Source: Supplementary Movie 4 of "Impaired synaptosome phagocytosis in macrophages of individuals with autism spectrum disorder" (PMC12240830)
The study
The authors grow macrophages from blood monocytes of adults with autism spectrum disorder (ASD) and typically developed (TD) adults, using GM-CSF or M-CSF. They add synaptosomes (purified synaptic material) from neurons made from healthy-control human iPS cells, and measure phagocytosis.

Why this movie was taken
It is one of eight example movies covering both macrophage types from one TD and one ASD donor. By the supplement's order, this one shows M-CSF macrophages from donor TD19; the printed label (TxsR) confirms the Texas Red filter, and Movie 3 should be the phase-contrast partner. Single greyscale panel. The signal is pHrodo Red, a dye bound non-specifically to synaptosome proteins that fluoresces more strongly as its surroundings become more acidic, as in phagolysosomes. The macrophages themselves carry no stated label. Live imaging, 20x objective, one image every 9 min for 90 min, starting immediately after synaptosomes were added. Printed scale bar 10 µm.

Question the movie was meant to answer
Does pHrodo Red signal in these macrophages change after synaptosomes are added, and if so when, where and in how many cells?

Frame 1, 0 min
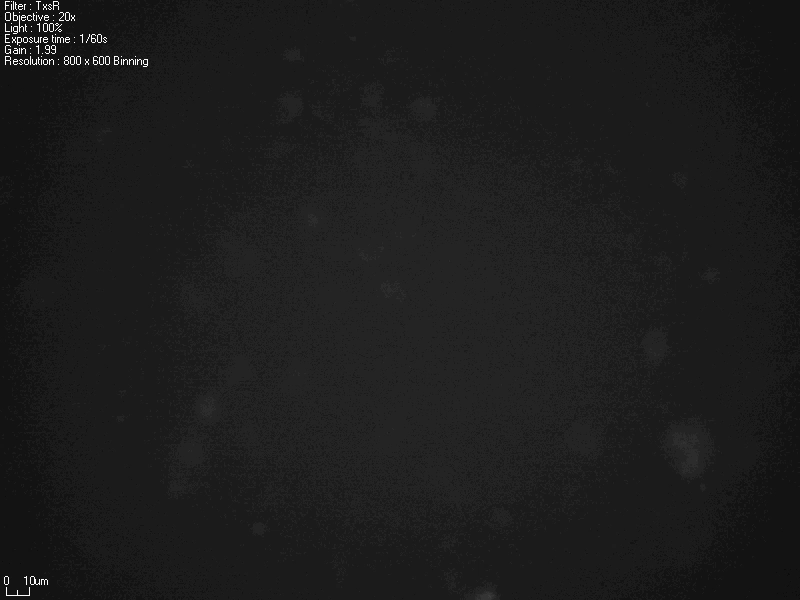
Monocyte-derived macrophages matured in M-CSF are meeting synaptosomes, the pinched-off nerve terminals of human iPS-derived neurons, and their capacity to engulf and acidify them is about to be tested. From other work, macrophages bind such cargo through receptors for complement, exposed phosphatidylserine and other surface cues, push actin-driven membrane around it and seal it into a phagosome. The proton-pumping V-ATPase and fusion with endosomes and lysosomes then lower the pH over minutes to tens of minutes. Because pHrodo Red rides on the synaptosome proteins and is weak near neutral pH, a rise in signal should report cargo reaching acidic compartments rather than contact alone.

At this moment almost no cargo appears to have been acidified: the field is close to background, with no sharp bright puncta inside recognisable cells. A few faint, diffuse patches, roughly 10–20 µm across and so macrophage-sized, stand out, the strongest toward the lower right and at the bottom edge. They could be cell autofluorescence, clumped synaptosomes glowing weakly at neutral pH, or very early uptake; one unlabelled frame cannot separate these. Macrophages without signal are invisible here, so the responding fraction cannot be counted from this channel alone. This frame serves as the baseline.

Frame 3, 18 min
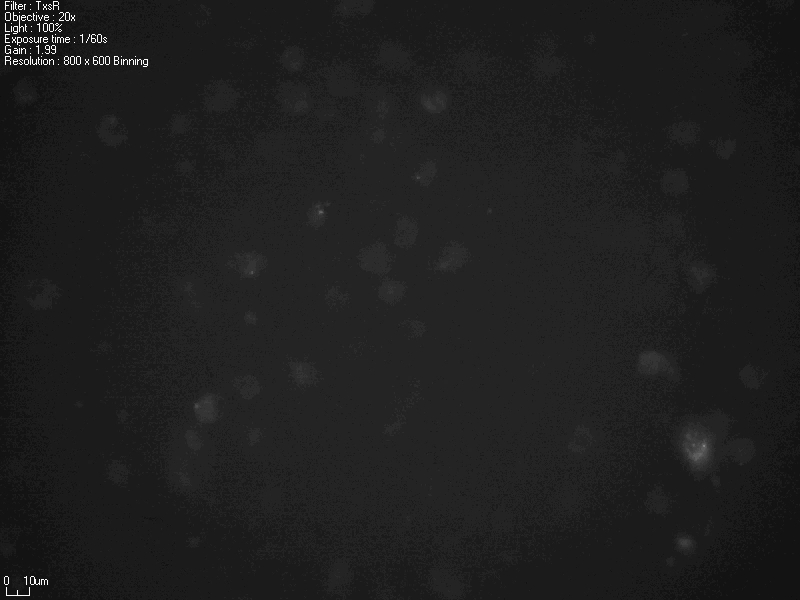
The macrophages have probably begun to internalise synaptosomes and acidify them, though strongly in only a few cells so far. The clearest case is the cell toward the lower right, a diffuse patch at baseline, which now holds a cluster of sharp pHrodo Red puncta within a brighter body. Such puncta fit individual phagosomes or endosomes whose pH is falling as V-ATPase pumps protons in. About four other cells, mostly left of centre, show one or two puncta each, and some of these lie near the cell margin, where newly sealed phagosomes would be expected.

Dozens of other macrophage-sized bodies have become faintly visible, some as rings or crescents with a dim centre, as if the nucleus excludes the signal. The phase-contrast partner confirms that these are cells, and shows some of them about as sharp at 0 min, so better focus alone is an unlikely explanation for all of them. Dispersed early uptake, or weakly glowing cargo on the surface, could add to autofluorescence, so they should not yet be counted as responders. The uneven start probably reflects differences in cargo contact or in maturation speed.

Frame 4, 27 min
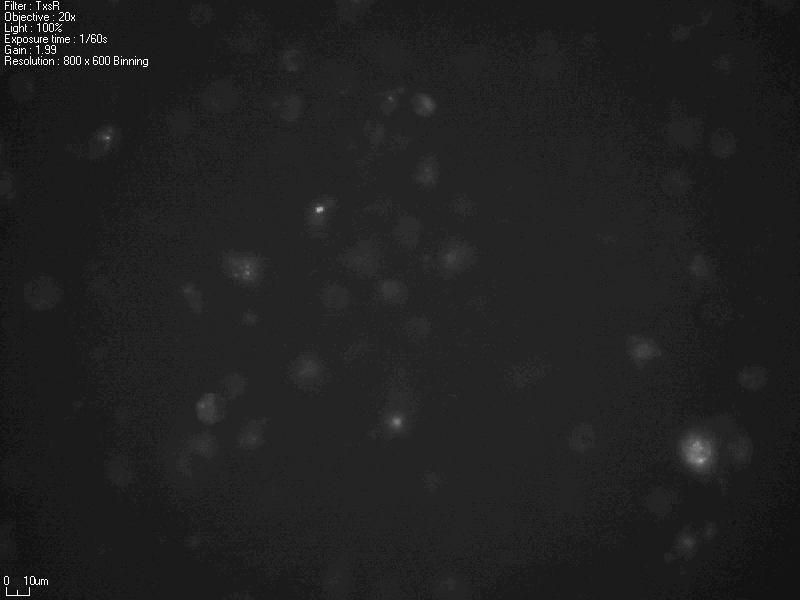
More macrophages are now acidifying synaptosome cargo, and those that started early are going further. The brightest cell, which held separate pHrodo Red puncta at 18 min, now glows through most of its body, with the puncta crowded into a near-continuous cluster. This suggests continued uptake, falling pH in existing phagosomes, or both; total signal alone cannot separate them. In one early responder, the small spots have given way to a single intense, compact focus, probably through phagosome clustering or fusion with lysosomes, while its neighbour now shows several puncta.

At least two cells without clear puncta before have gained a bright focus, one where only a faint streak was visible, so the start is staggered between cells. The gain is not uniform: one cell's marginal punctum is no longer distinct, perhaps because the vesicle moved out of focus. Most faint bodies still lack puncta, and several have brightened slightly again. Steady autofluorescence should not rise, so a little surface-bound or weakly acidified cargo may contribute to their dim signal, although the coarse grey levels near background make such small changes hard to measure.

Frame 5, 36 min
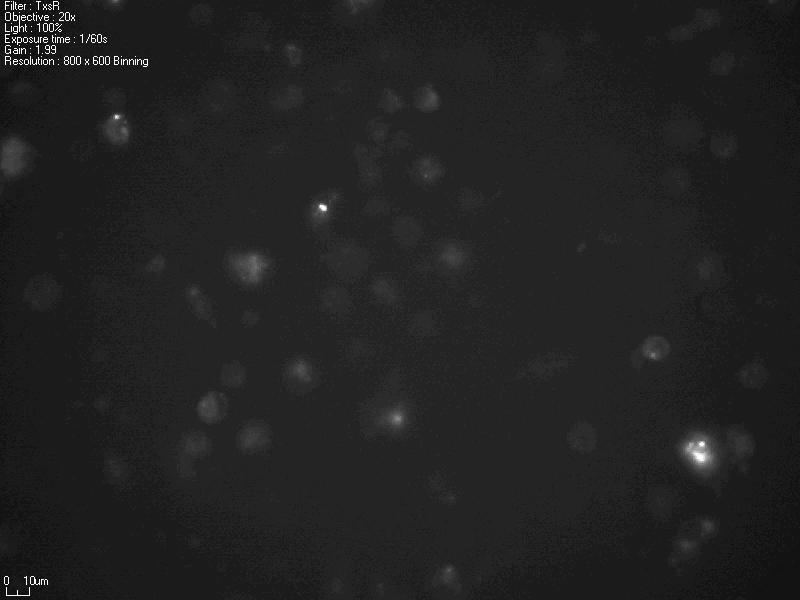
Acidification is deepening in the macrophages already carrying cargo and is becoming visible in a few more. In the brightest cell, the crowded pHrodo Red puncta have given way to a few larger, more intense foci. This fits phagosomes clustering or fusing with each other and with lysosomes as their pH falls, although unresolved neighbouring vesicles would look the same.

The upper-left responder has shifted by several micrometres and rounded up. It now has an intense punctum at its margin and dimmer spots inside, where before its main punctum lay further in. Nine-minute gaps cannot show whether this is the same vesicle, so a marginal position is weaker evidence of a newly sealed phagosome than I suggested at 18 min.

On the right, a diffuse cell now shows a distinct punctum, and a cell at the left edge is much brighter, through acidification or by moving into view. Left of centre, one cell's puncta have blurred into a brighter patch, possibly because of focus. Most faint bodies remain nearly unchanged, so strong responders are still a minority.

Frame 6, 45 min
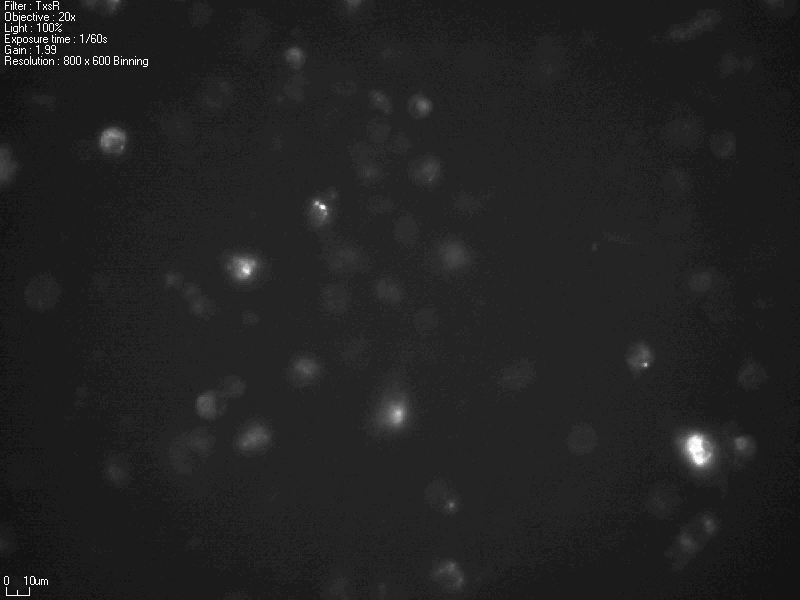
Phagosomal acidification continues mainly in macrophages that had already responded. The cell left of centre that had blurred into a patch now has a tighter, brighter body with an intense pHrodo Red focus, which fits cargo gathering in acidic phagolysosomes, although sharper focus may contribute. In the brightest cell, the separate foci have merged into a larger bright mass in which lobes can still be made out. Parts of it are already saturated, so further acidification there may be hidden.

The early responder with one compact focus now shows at least two adjoining foci. This weakens my 27 min suggestion of fusion: its vesicles may only have been clustered, or another has since acidified. The upper-left cell has lost its intense marginal punctum but glows more broadly, perhaps because the vesicle moved inward or out of focus.

Recruitment also continues: a faint cell near the bottom centre has gained a distinct punctum, and the brightest cell's neighbour has a brighter spot. Most faint bodies remain unchanged.

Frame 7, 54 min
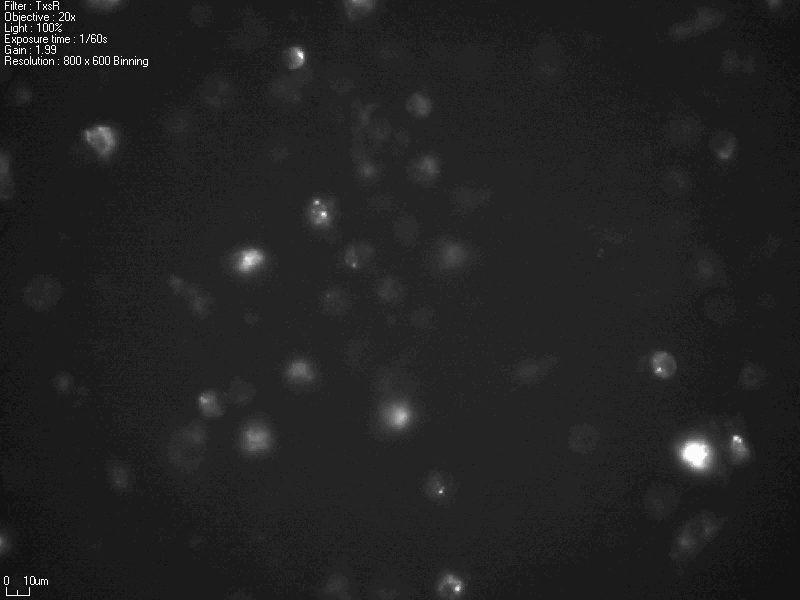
The macrophages are still recruiting new responders while their existing cargo acidifies further. A faint cell near the centre and one near the top have each gained a distinct pHrodo Red punctum or focus, and a cell at the bottom edge now shows several sharp spots. The brightest cell's neighbour has gone from a hazy spot to a tight group of intense puncta. The brightest cell itself is now a solid, saturated mass, so its further acidification can no longer be judged.

The early responder now holds several separate puncta spread through its body, further evidence against the fusion I suggested at 27 min; its vesicles were probably clustered and are being moved, or newly acidified ones have joined them.

The cells are also motile: the right-hand responder has moved about 10 µm while nearby faint cells stayed put, and its punctum now lies on the opposite side. The upper-left cell has lost its rounded outline, so its rounding was temporary. Many faint bodies still show no puncta.

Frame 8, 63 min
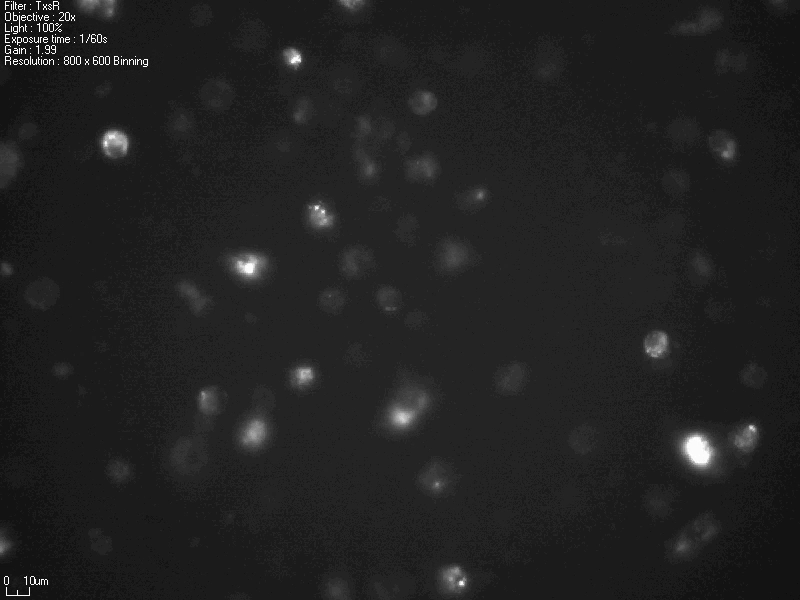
The macrophages continue to acidify cargo, with much of the gain in cells already responding. The cell left of centre now has a near-saturated pHrodo Red core, and a hazier responder below it has become brighter and more compact, although focus may contribute. Recruitment has slowed but not stopped: a faint cell right of the upper centre has gained a bright focus, and another near the centre shows small spots at its margin.

Cargo is also being rearranged. The upper-left cell has rounded up again, so its shape fluctuates, and bright material now surrounds a dim area, probably the nucleus. The bright cell in the lower centre carries its signal at one end beside a dimmer, ring-like body, either cargo beside its nucleus or an overlapping neighbour.

The right-hand responder moved about another 9 µm and now shows several spots. One cell near the centre lost its distinct puncta, more likely through focus than loss of acidity. Many faint bodies remain without puncta.

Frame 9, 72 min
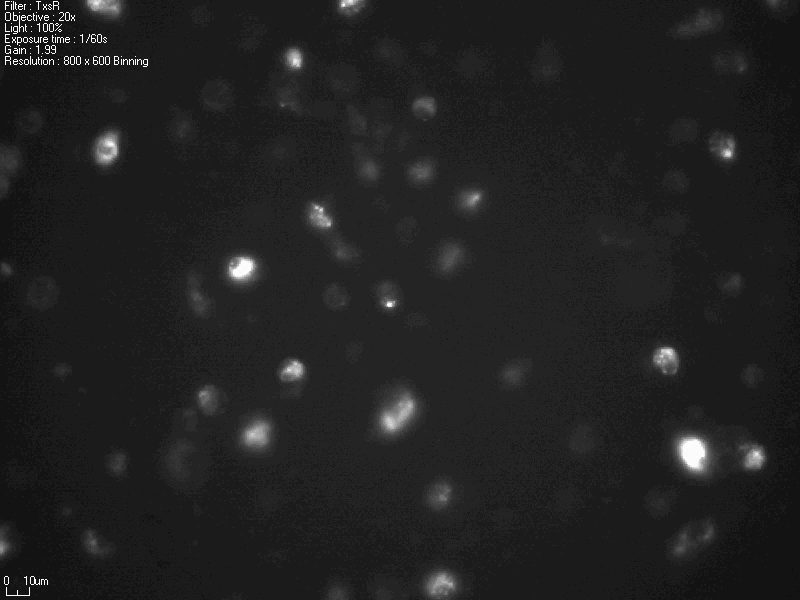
The macrophages are still loading acidic compartments and moving that cargo around inside themselves, with a few late responders joining. Near the centre, a cell that had only small marginal spots now carries one intense pHrodo Red focus at its margin, which fits falling pH in one vesicle or several gathering together. A faint cell near the lower left has gained bright patches, and the late responder right of the upper centre is brighter and larger, although focus may contribute. A round cell toward the upper right has also brightened strongly: its signal nearly doubled, all on the side that already held a dim crescent, while the cell itself stayed in place.

In the lower-centre cell, signal that sat at one end now extends through the ring-like body. Cargo spreading through one cell could do this, but the phase-contrast partner shows adjoining granular bodies there, so a neighbour filling with its own cargo remains possible. The cell left of centre is now largely saturated except for a dim notch, possibly its nucleus.

Carrying cargo does not stop movement: the right-hand responder moved about 8 µm. The signal of the brightest cell's neighbour brightened and shifted by about 7–9 µm, partly perhaps by redistribution inside the cell, whose phase outline moved less. Many faint bodies remain without puncta.

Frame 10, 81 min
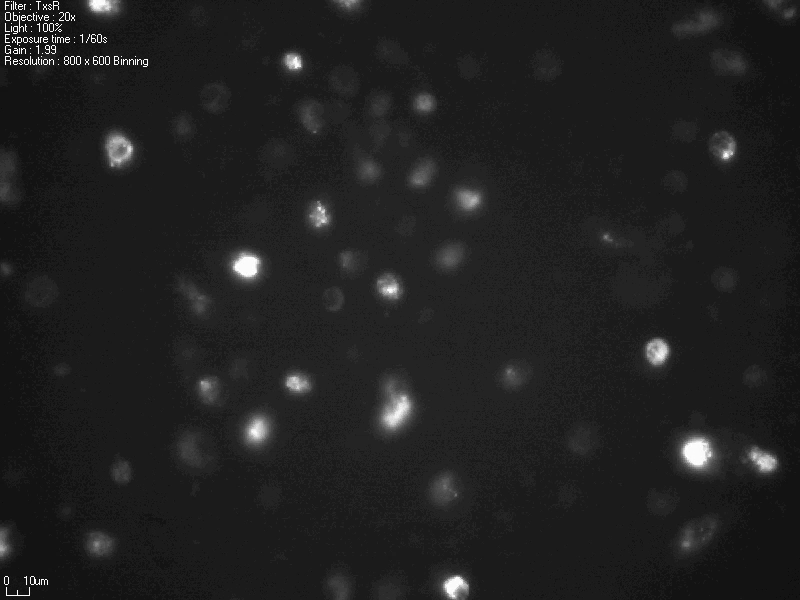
The macrophages continue to load and acidify cargo, and a late starter can catch up quickly. The central cell, which had one intense marginal pHrodo Red focus at 72 min, now carries bright puncta through most of its body. Many vesicles have probably acidified within minutes of each other, although the cell also shifted several micrometres and may have rotated. The cell at the bottom edge moved about 6 µm and is now partly saturated, and the right-hand responder is brighter and more evenly filled.

Recruitment goes on: a diffuse cell right of the lower centre gained a small punctum, another punctum appeared in a faint spread cell to the right of centre, and several dim cells became brighter.

The upper-left cell now shows a clear ring of signal around a dim centre, which fits cargo packed around the nucleus. By contrast, the stationary cell toward the upper right keeps its brightest cargo on the same side as before. The saturated cell left of centre has lost its notch, so glare or vesicles may now cover its nucleus. The lower-centre signal has become one continuous bright mass with a separate dim lobe at its end, which still does not tell one cell from touching neighbours. Many faint bodies still lack puncta.

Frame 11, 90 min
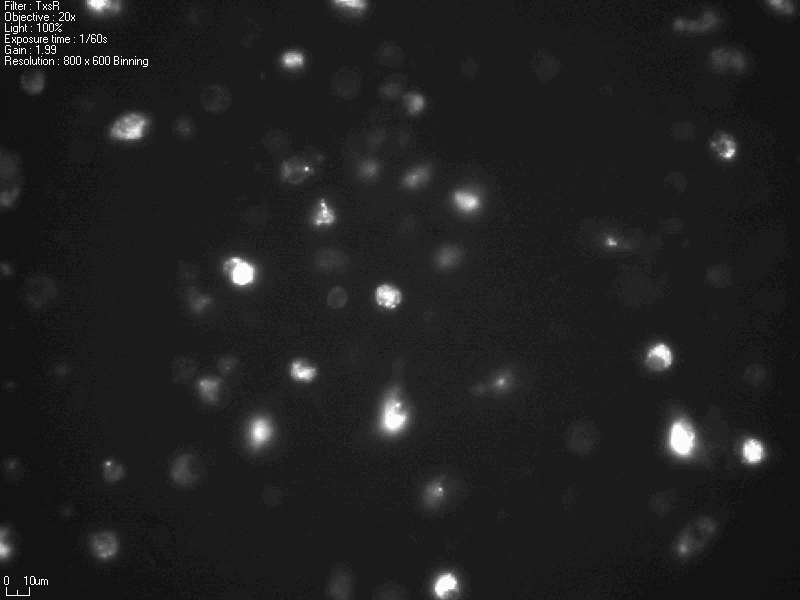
The macrophages end the movie still acidifying and repositioning cargo, with no clear plateau. The right-hand responder, almost evenly filled at 81 min, now holds its pHrodo Red signal in an intense crescent beside a dim round area, probably the nucleus. Cargo has moved to one side or the cell has turned, so its earlier even filling may have reflected its orientation. The upper-left cell moved about 11 µm, elongated and lost its perinuclear ring, so that arrangement was temporary, whereas the stationary upper-right cell still carries its cargo on the same side.

The brightest cell stretched and moved about 9 µm, while its neighbour became compact and partly saturated. Late starters continue. Just above the early responder with several puncta, a cell has appeared with one intense punctum and a dim ring, where almost nothing was visible at 81 min; it may have moved in or come into focus. Faint cells at the lower left and bottom centre have gained sharper puncta, and the diffuse cell right of lower centre has a brighter focus.

Overall, near-background signal has become strong vesicular signal in roughly twenty cells, with staggered onset. The phase-contrast partner shows about seventy macrophage-sized bodies in the same field, so strong responders are about a third, depending on where the line is drawn. Many faint bodies remain without puncta.

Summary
Macrophages engulf synaptosomes into phagosomes, which, from other work, acidify as they gain V-ATPase by fusing with endosomes and lysosomes (PMC7829662). pHrodo Red brightens as that happens. At 0 min the cells were near background, with only a few diffuse patches. By 18 min one cell held clustered puncta and about four others held one or two. By 27 min signal filled most of the brightest cell, and new cells were starting. By 54 min many cells carried vesicular signal and the brightest was saturated. Recruitment paused around 63 min, then went on to the end: the central cell went from one marginal focus at 72 min to puncta through most of its body at 81 and 90 min. Meanwhile many cells moved, changed shape and rearranged cargo. One early focus became several puncta, which argues against my early idea of fusion. At 90 min roughly twenty cells were strongly positive, and total signal was still rising, with no plateau. Many faint bodies never gained puncta.

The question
The movie answers this largely. pHrodo Red signal clearly rises: it is near background at 0 min, punctate in a few cells at 18 and 27 min, widespread by 54 min and strong in roughly twenty cells at 90 min. It appears as puncta within macrophage-sized bodies, later as crescents, rings or filled cells, which fits acidic phagosomes. Onset differs between cells, from 18 min or earlier to 90 min. The phase-contrast partner shows the same field with about seventy macrophage-sized bodies, so about a third respond strongly; the figure depends on the threshold, and dimmer cells would raise it. Saturation hides late gains in the brightest cells. Dim, cell-wide signal also rose over the first 27 min and then mostly levelled off; autofluorescence alone should not do this, but coarse grey levels and some haze at 0 min limit that reading. No cargo-free or uptake-blocked control is shown for this donor, so phagocytosis is inferred. One donor cannot address ASD versus TD.

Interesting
First, onset is staggered, and some cells stay dim. A ring-like cell at the left hardly changes from 27 to 90 min, and a round cell beside the upper-left responder, touching it for much of the movie, stays close to background while that responder fills. Macrophages may differ in receptors, maturation or local cargo contact, or some may be dead. I am confident of the stagger, less so of its cause. Double-labelled synaptosomes (pH-insensitive plus pHrodo), a viability dye and receptor staining could separate these.

Second, a slow starter can fill quickly, as the central cell did between 72 and 81 min. First uptake may prime further uptake, or vesicles engulfed earlier may acidify together; rotation could contribute. Confidence is low. Faster confocal imaging, with bafilomycin to block acidification or cytochalasin D to block uptake, would help.

Third, the stability of cargo arrangement seems to follow cell movement. In the motile right-hand and upper-left cells, crescents and rings come and go, and phase contrast shows the right-hand cell swinging its lamella round from frame to frame. In the round, stationary upper-right cell, a crescent builds up on the same side from 54 to 90 min. Turning of the whole cell may therefore explain much of the apparent rearrangement, with microtubule transport as an alternative. I am fairly sure of the contrast between these cells, which are only three, and unsure of the mechanism. Nuclear and lysosomal dyes, with nocodazole, would test this.

